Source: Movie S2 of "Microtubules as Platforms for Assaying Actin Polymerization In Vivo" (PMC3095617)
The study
The authors fuse actin regulators to a microtubule-binding domain (MBD, from human MAP4), express them in cultured cells, and use live imaging to test what each regulator does when placed at microtubules.

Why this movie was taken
It tests the fusion carrying VVCA, the C-terminal part of mouse N-WASP, which binds actin monomers and can activate Arp2/3 complex. Living B16-F1 mouse melanoma cells express two fluorescent proteins, shown side by side in greyscale for the same field. Left, labelled MBD-VVCA: the EGFP-tagged fusion. Right, labelled p16B: mCherry-tagged p16B (ArpC5B), a subunit of Arp2/3 complex, used to mark that complex. Imaging is by epifluorescence at 37°C. There are 30 frames; the printed clock is in seconds, shows no number in the first frame and 290 in the last, so about 10 s per frame if evenly spaced. Scale bar 10 µm.

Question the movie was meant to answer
Where is the Arp2/3 marker in cells expressing the fusion, and how does its distribution compare with that of the fusion over time?

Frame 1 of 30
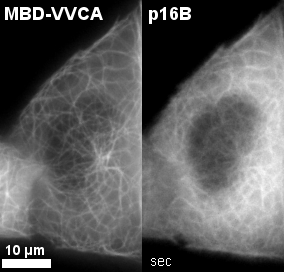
The microtubules of this B16-F1 melanoma cell carry the MBD-VVCA fusion, which lines a curving network that converges on a bright focus beside the nucleus, probably the centrosome. Arp2/3 complex normally exchanges between a cytosolic pool and sites where membrane-bound activators such as WAVE or N-WASP switch it on. There it nucleates branched actin, most conspicuously in the lamellipodium. VVCA supplies the activating end of N-WASP without its usual regulation, its V motifs binding actin monomers and its CA region binding Arp2/3. The experiment asks whether moving that module to microtubules brings the complex along.

Already, some Arp2/3 appears to be there: p16B forms filaments above its cytoplasmic haze, and several arcs between nucleus and cell margin match microtubules decorated by the fusion. Much p16B remains diffuse, brightest around the nucleus where the cell is probably thicker, and largely excluded from the nucleus itself. No continuous p16B-rich band marks the visible free edges, so this cell shows no obvious lamellipodium here. The neighbouring cell is bright for the fusion but dim for p16B, which argues against simple EGFP bleed-through. Recruitment does not prove activation, since actin is unlabelled.

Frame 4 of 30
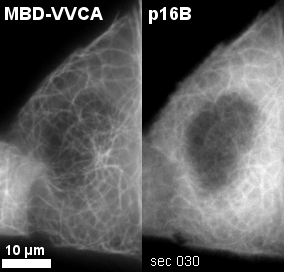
The Arp2/3 complex stays with the fusion-decorated microtubules over these 30 s. The long arcs between the nucleus and the upper margin persist in both channels. Most of their apparent shift is not microtubule motion: this cell and its neighbour slide the same way by roughly 0.3–0.4 µm, as in stage drift. Once that shared slide is discounted, the fusion-decorated array changes only slightly. Over the nucleus, where the cytoplasmic haze is weaker, p16B is seen as a faint curved filament that coincides with an arc of the fusion and lies there from the start. Agreement down to such fine, isolated filaments is the real evidence that p16B is held on this lattice, presumably by the CA region; the joint shift adds little. Individual complexes may still exchange quickly with the diffuse pool, which steady-state imaging cannot show.

The small remaining changes probably reflect microtubules bending while ends grow or shrink, though single ends cannot be followed in this dense mesh. The p16B signal forms no spreading clouds or moving patches around them, and the margins do not protrude, so recruitment has no visible protrusive consequence here.

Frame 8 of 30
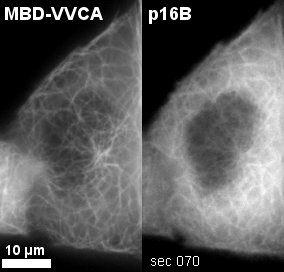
The microtubule array over the nucleus is changing modestly, and Arp2/3 complex follows it. The clearest change is a gain: at 60–70 s a thin transverse strand becomes traceable across the nucleus in the fusion, and p16B marks the same line in the same interval. The fusion contrast roughly doubles there, so a microtubule probably moved into this path or into focus, and it carries p16B as soon as it can be seen. The curved p16B filament noted earlier becomes harder to see by 70 s, but its microtubule is not lost: the fusion still marks the arc in the same place with most of its earlier contrast, and a weaker p16B ridge remains beside it. Slight softening of focus across the field, rising haze or a small change in height explains this better than depolymerisation or release of Arp2/3.

Elsewhere, the hooked filament beside the centrosome and the arcs toward the upper margin remain recognisable in both channels. p16B filaments also converge on the centrosome, but the focus is much weaker in p16B, about 10% above its surroundings against about 30% for the fusion, because it sits in bright perinuclear haze. The cell margins do not protrude.

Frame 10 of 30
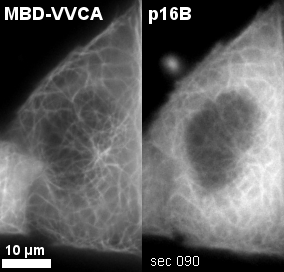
The Arp2/3 complex remains on the fusion-decorated microtubules while the array keeps making small adjustments, so recruitment has now held for about 90 s. At the nuclear notch, p16B still follows the bend of a fusion-decorated microtubule along the nuclear edge. Between the nucleus and the upper margin, a steep p16B segment has become easier to trace, and it matches a segment of the fusion there. That could be a microtubule shifting into focus or neighbours bundling rather than new recruitment, since both channels show it. The broad p16B haze also persists, consistent with a large pool not bound to microtubules.

The margins stay nearly still, with no p16B-rich protrusion. The round p16B-channel spot outside the cell is probably out-of-focus debris in the medium rather than an Arp2/3 structure: it enters at 80 s, travels roughly 10 µm by 90 s, and has no fusion counterpart.

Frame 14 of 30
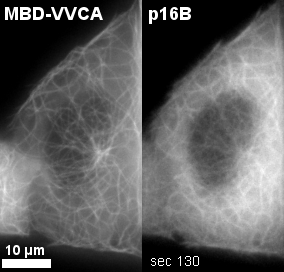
Arp2/3 complex stays on the fusion-decorated microtubules, and a second layer of the array now shows the same association. From 90 to 120 s the network changes little. Then, within one 10 s step, filaments over the nucleus, near the margins and in the neighbouring cell all change or sharpen together, and the nuclear outline alters too. Growth and shortening would not be synchronised across two cells, so this is most likely a focus shift exposing other microtubules, not new assembly or recruitment.

The new view still tests the system: p16B traces crossing filaments near the left margin and a star-like intersection above the nucleus, both matching the fusion, and a faint p16B mesh appears over the nucleus where the fusion shows filaments. Recruitment therefore seems to be a general property of the decorated array. The centrosomal focus still lacks an equally distinct p16B counterpart, and neither clouds of p16B nor a clear protrusion appears.

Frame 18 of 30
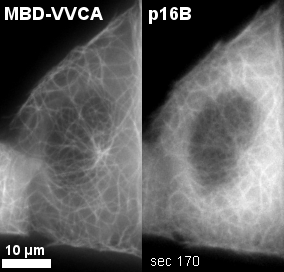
The Arp2/3 complex continues to follow the fusion-decorated microtubules, now for 40 s in the newly exposed layer. The main change is over the lower nucleus: microtubules reaching toward the centrosome become more nearly parallel between 130 and 170 s, and the p16B filaments there become more aligned too, though less strongly. The change is gradual over several frames and visible in both channels, so microtubules are probably sliding or being drawn straight with the complex bound, although the recent change of focus may contribute. The thin transverse p16B strand across the nucleus, first traceable at about 70 s, stays on its microtubule and is clearer in this focal layer. Its persistence shows that the association outlasts the change of view and is not new recruitment.

Below the nucleus, a looped p16B filament lasts throughout while the mesh around it shifts modestly. Microtubules are probably being bent and exchanged there, with the complex bound along them. The star-like p16B intersection above the nucleus fluctuates in clarity but keeps its position on the fusion-decorated crossing.

No margin protrudes and no p16B clouds spread from the microtubules, so sustained recruitment still brings no visible protrusion.

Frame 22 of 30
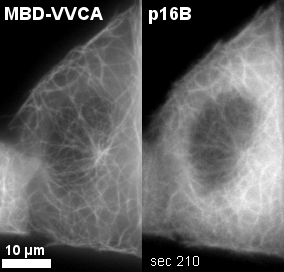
The Arp2/3 complex marks part of the centrosomal microtubule aster over the nucleus, and this arrangement is now steady. Several fine p16B strands converge on the nuclear edge beside the centrosome and match the fan of fusion-decorated microtubules. They are easy to see at 200–210 s, but the match is no closer than before, so this is neither aster growth nor clear new p16B binding. The strands over the lower nucleus keep the near-parallel order they reached by 170 s. The focus itself is marked by p16B only weakly, roughly 12% above its surroundings against about 33% for the fusion, within bright perinuclear haze.

Below and to the left of the nucleus, an arch-shaped p16B filament changes shape gradually: its rounded left arm at 170 s becomes straighter and steeper by 210 s, while its apex stays in place. The fusion marks the same arch, although its outer arm is hard to separate from the bright neighbouring cell. The microtubule carrying the complex is probably being bent or pulled straight along the cell boundary, although replacement by a neighbour is possible.

The margins remain nearly still, with no p16B-rich protrusion.

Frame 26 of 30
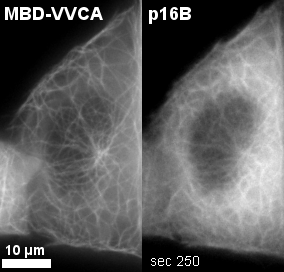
The microtubule fan beside the centrosome holds its near-parallel order over the lower half of the nucleus, and Arp2/3 complex stays on it. At 240–250 s p16B forms a series of transverse strands that match the fusion-decorated microtubules. The order in the fusion is the same as at 170–210 s, and that in p16B is similar or at most slightly clearer. The aligned group has therefore lasted about 80 s, which suggests that microtubules there settled into a stable arrangement, perhaps pressed between the nucleus and the cell surface. Recruitment outlasts the realignment rather than accompanying it only briefly.

Elsewhere the association is also steady: the arm of the p16B arch below and to the left of the nucleus stays oblique and straightens a little more along the cell boundary. The diffuse p16B pool remains large, the centrosomal focus is still much weaker in p16B than in the fusion, and the margins show no p16B-rich protrusion.

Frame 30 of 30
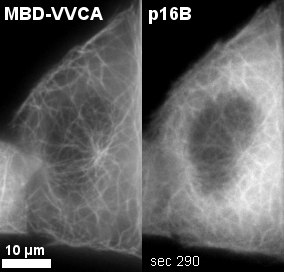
The Arp2/3 complex remains on the fusion-decorated microtubules to the end, and the array keeps its layout. Over the lower nucleus, the fusion-decorated fan is as well aligned at 290 s as at 250 s. The p16B strands look somewhat less regular in the last frames, but because their microtubules have not lost order, haze and frame-to-frame noise explain this better than loosening or release. The transverse strand, the oblique strand below the nuclear notch and the crossing above the nucleus all persist in both channels, with no clear gain or loss of p16B.

Over 290 s, p16B matches the fusion along many microtubules but also keeps a large diffuse pool, and no p16B-rich protrusion forms. VVCA on microtubules thus appears sufficient to recruit Arp2/3. The same study's companion movies support this: p16B follows no microtubules in cells expressing MBD alone or MBD-VV, where it instead marks spots and the cell edge, so recruitment depends on the CA part. A companion movie with labelled actin also shows actin along MBD-VVCA microtubules, so the recruited complex is probably active, although this movie itself cannot show that.

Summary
MBD holds the N-WASP VVCA module on microtubules, where its CA region can bind Arp2/3 complex. From the first frame, p16B marks filaments that match fusion-decorated microtubules, above a large diffuse pool brightest around the nucleus. The complex stays on the array as it changes. Over 0–30 s most apparent movement is a slide of the whole field, and the array itself changes little. At 60–70 s a transverse strand appears over the nucleus in both channels, while a curved arc slowly dims in place. At 130 s, an abrupt change across both cells, most likely a focus shift, exposes other microtubules that also carry p16B. By about 170 s the strands over the lower nucleus have become more nearly parallel, probably as microtubules slide or straighten, and the fusion-decorated group stays aligned to 290 s. Throughout, no p16B clouds or p16B-rich protrusions appear. The complex is therefore recruited persistently, without a visible protrusive response.

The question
Arp2/3 complex lies partly along fusion-decorated microtubules and partly in a diffuse cytoplasmic pool largely excluded from the nucleus. Once the haze is discounted, the fine structure of the two channels matches closely from the first frame to 290 s (correlation about 0.8), including over the nucleus and around the centrosome. The overall distributions are not identical: p16B has much more haze and a much weaker centrosomal focus. Frames 1 and 4 show matching arcs, frame 8 the new strand, frame 14 the newly exposed layer and frames 18–30 the aligned fan. Companion movies supply controls absent here: p16B follows no microtubules with MBD alone or MBD-VV (correlation about 0.2), so CA is needed, and actin lines MBD-VVCA microtubules. This movie alone does not show actin nucleation.

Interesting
1. The centrosomal focus is about 33% above its surroundings for the fusion but about 12% for p16B, although p16B filaments converge there. Perinuclear haze probably masks much of the focus; limiting or less accessible Arp2/3 is also possible. Arp2/3 is found at interphase centrosomes in other cells [PMC6520610]. I am confident of the contrast, but not its cause. Confocal ratio imaging against a soluble fluorescent protein would test this.

2. No p16B-rich edge or spots accompany recruitment, whereas companion cells expressing MBD alone or MBD-VV show both. The fusion may divert Arp2/3 from the cell edge. Inactive complex is a less likely explanation, because actin lines these microtubules in the companion movie. The absence is clear in this field, but one cell per condition makes diversion a guess. Counting lamellipodia across many cells against fusion level, with a CA mutant, would test it.

3. The transverse strand gains fusion and p16B signal together at 60–70 s, suggesting that recruitment follows the microtubule within 10 s or less. My confidence is low, because an already decorated microtubule may simply have come into focus. Imaging p16B at single growing ends, or nocodazole washout, would test how fast the complex loads; FRAP would measure its exchange.

